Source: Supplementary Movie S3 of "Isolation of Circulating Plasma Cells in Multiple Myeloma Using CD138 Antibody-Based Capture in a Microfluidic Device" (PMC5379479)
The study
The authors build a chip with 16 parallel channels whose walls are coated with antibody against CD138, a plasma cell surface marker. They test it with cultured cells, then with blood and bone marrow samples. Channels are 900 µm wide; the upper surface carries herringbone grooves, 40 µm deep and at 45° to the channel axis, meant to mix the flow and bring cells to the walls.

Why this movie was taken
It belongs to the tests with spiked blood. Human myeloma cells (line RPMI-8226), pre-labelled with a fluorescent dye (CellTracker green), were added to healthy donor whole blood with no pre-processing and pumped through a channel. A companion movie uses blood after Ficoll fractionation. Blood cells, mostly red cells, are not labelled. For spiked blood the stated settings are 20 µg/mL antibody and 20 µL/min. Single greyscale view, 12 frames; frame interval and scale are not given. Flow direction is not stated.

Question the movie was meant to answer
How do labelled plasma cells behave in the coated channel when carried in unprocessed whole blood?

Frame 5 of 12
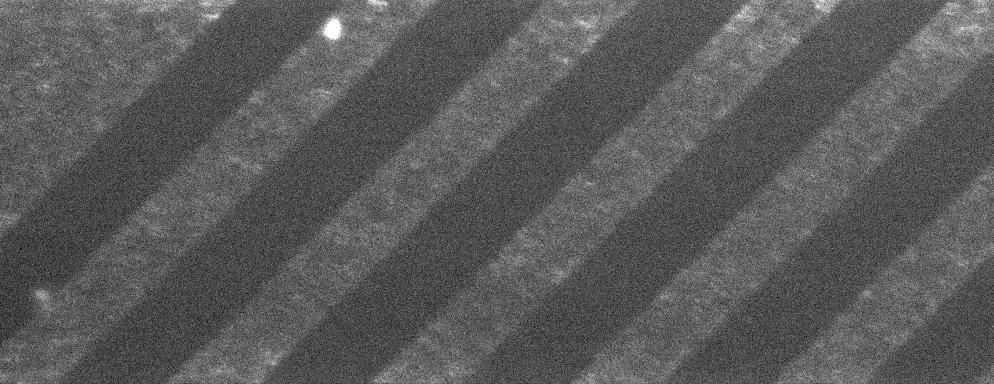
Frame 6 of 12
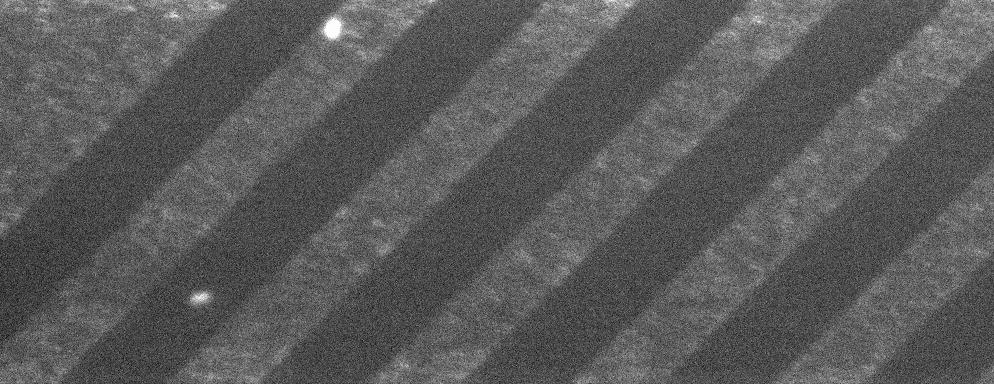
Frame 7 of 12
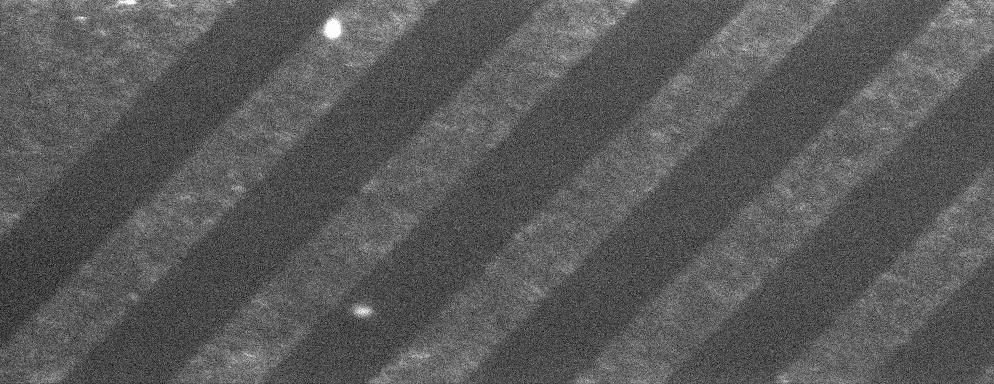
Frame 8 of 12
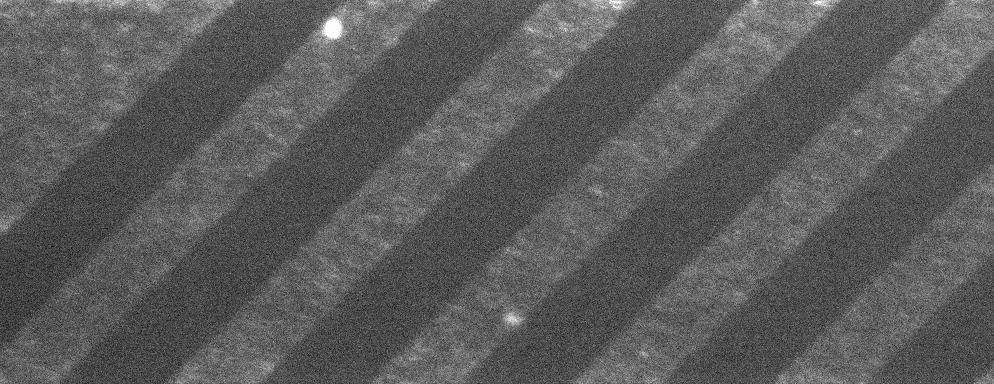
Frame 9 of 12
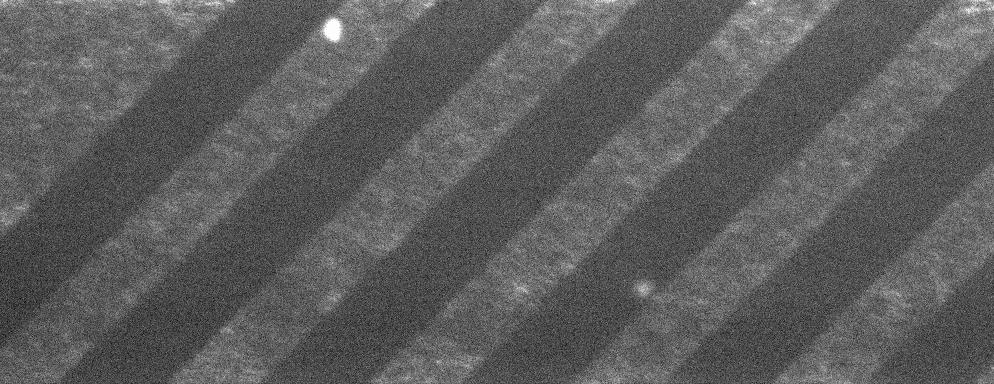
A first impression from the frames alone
The free cell's brightness repeats every four frames, which is almost exactly three groove repeats. Seen: the free cell is dim in 5, bright in 6 and 7, intermediate in 8, dim in 9, and bright again in 10 and 11. By eye it advances about three-quarters of a groove repeat per frame, so frames 5 and 9, 6 and 10, and 7 and 11 show it at nearly the same place in the pattern, three grooves later. The signal state matches in all three pairs. Inference: the slow fading and recovery is probably a strobed view of a faster cycle that happens once per groove, not a slow drift in depth or random shading by red cells. The notes treat the changes as separate depth shifts. Three pairs from one cell are few, and identity across frames is assumed.

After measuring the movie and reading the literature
Drifting cell's blur follows the groove pattern
In one film, a single glowing cell carried through whole blood passed similar groove positions in three pairs of frames; its blur matched closely in all three, but its total brightness matched in only one, so a repeating brightness cycle at every groove is plausible but not proven.

Two tests would settle this claim: folding many free cells by groove phase in whole blood, and sampling each groove densely. Neither can be done, since the movie holds one free cell seen seven times. The measurements that went against the claim come first.

Total light, corrected for saturation, matches in only 1 of 3 same-phase pairs (ratios 1.03, 1.22, 1.49), no better than adjacent frames, permutation p 0.28. In Movie S1, where a cell in buffer is sampled more finely, total light varies just 7% with no stable groove frequency. The brightness repeat is therefore a match of dim/bright classes, not a measured cycle.

What was right is the geometry: 3 of 3 four-frame steps are almost exactly three grooves (2.94, 2.97, 3.04). Blur width also matches across the 3 pairs (p 0.04), though this is uncorrected and is lost when any pair is left out (0.07-0.27).

The best support for a faster cycle is motion. In 2 of 7 sightings, frames 6 and 10, the streak left during one exposure points 13-14 degrees upward while the net path on both sides is level or downward. The cell's heading must change between frames. In S1, one cell crossing about 3.7 grooves is wider in the groove than under the ridge in 4 of 4 repeats, and heads upward in grooves and downward under ridges, fitting one cycle per groove (R2 0.60 and 0.80). A test that respects serial correlation reaches only 0.056, its floor for 18 images.

Seen: heading and blur linked to the groove pattern, in one cell in each of two movies. Untested: that depth causes the blur, and that blood absorption, slow drift or random red-cell shading causes the brightness change. The S3 cell is sharpest over what I infer to be the groove, the S1 cell under the ridge; a different focal plane could explain this but is not stated.

Much of this is expected. All source figures and the supplement were opened. Fig 1b and the S1 description already say the cell changes depth, seen as change in focus, because of the herringbones. The nearest outside paper opened, PMC6189968, reports motion fluctuating at each groove, lost at high hematocrit in a shallow channel but with particles entering grooves in a 45 um one. What is left is one whole-blood cell with a matching blur in three pairs: a small new case of a known effect. Interest is low.

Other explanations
A. Slow drift in depth or blood cover added to the groove cycle. For: 2 of 3 pairs are brighter the second time (1.22, 1.49). Against as sole cause: frame 9 is as dim as frame 5 (1.03). Added term 0.5; sole cause 0.1.
B. Random shading by red cells. For: frames 7 and 11, 0.04 apart in phase, differ by 49%; permutation p 0.28. Against: stuck cell varies about 7% (saturated, possibly another depth, so weak); blur matches in 3 of 3 pairs. Main cause of the light change 0.3.
C. Optical effect of groove edges or stripes with no depth change. For: dim sightings 5, 8, 9 lie at phases 0.96, 0.39, 0.90, within about 0.1 of a stripe edge (0 or 0.45). Against: S1 width is raised across the groove interior (2.14-2.26 px). 0.2.
D. Smear diluting the peak. Against: the brightest sightings have the longest streaks. 0.02.
E. Different cells in successive frames. Against: one blob per frame, regular 131-165 px steps. Identity is still assumed. 0.03.
F. Codec, repeated frames or gain. Against: steady frame differences and stuck cell. 0.02.
These overlap and do not sum to one.

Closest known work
PMC5379479 (source, opened): focus change from herringbone mixing for one cell in PBS. Left over: groove-phase fold and whole blood.
PMC6189968 (nearest outside paper, passages opened): beads and Jurkat cells in blood in a slanted-groove channel. Beads at low hematocrit move helically and 'fluctuated when they passed the grooves'; at 45% hematocrit no fluctuation; in a 45 um high channel at 45% hematocrit particles did enter grooves and follow the groove angle. Same: groove-by-groove deviation, even in whole blood. Differs: lateral paths, not blur or brightness by phase.
PMC5727182 (passages opened): diagonal ridges give helical flow with height-dependent deflection and 3D imaging. No blood in what was read.
PMC9873379 (passages opened): simulated particle paths in a herringbone mixer of similar size (50 um channel and grooves, 200 um pitch). No imaging.
PMC5096722 (abstract only): groove shape and mixing.
What is left as new: one whole-blood cell whose blur matches in three same-phase pairs.

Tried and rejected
Repeat of integrated light at lag 4: not supported (p 0.28; 0.20-0.47 leaving a pair out). Blur repeat: not robust to leaving a pair out (0.07-0.27). Raw S1 light seemed to dip under a ridge, but pixels are saturated; the saturation-aware fit removed it. S1 light cycle: R2 0.36, shuffle p 0.04, circular-shift p 0.11, frequency unstable. S1 width and tilt by circular shift: 0.056 each, 0.22 and 0.11 for the last 9 images alone. S1 has 133 frames but only 18 distinct images of the free cell. Texture in dark stripes too weak for a direction. Depth sign not recoverable: viewing side and focal plane of S3 are not stated. Two further literature searches and a third found no groove-phase fold of brightness or blur.

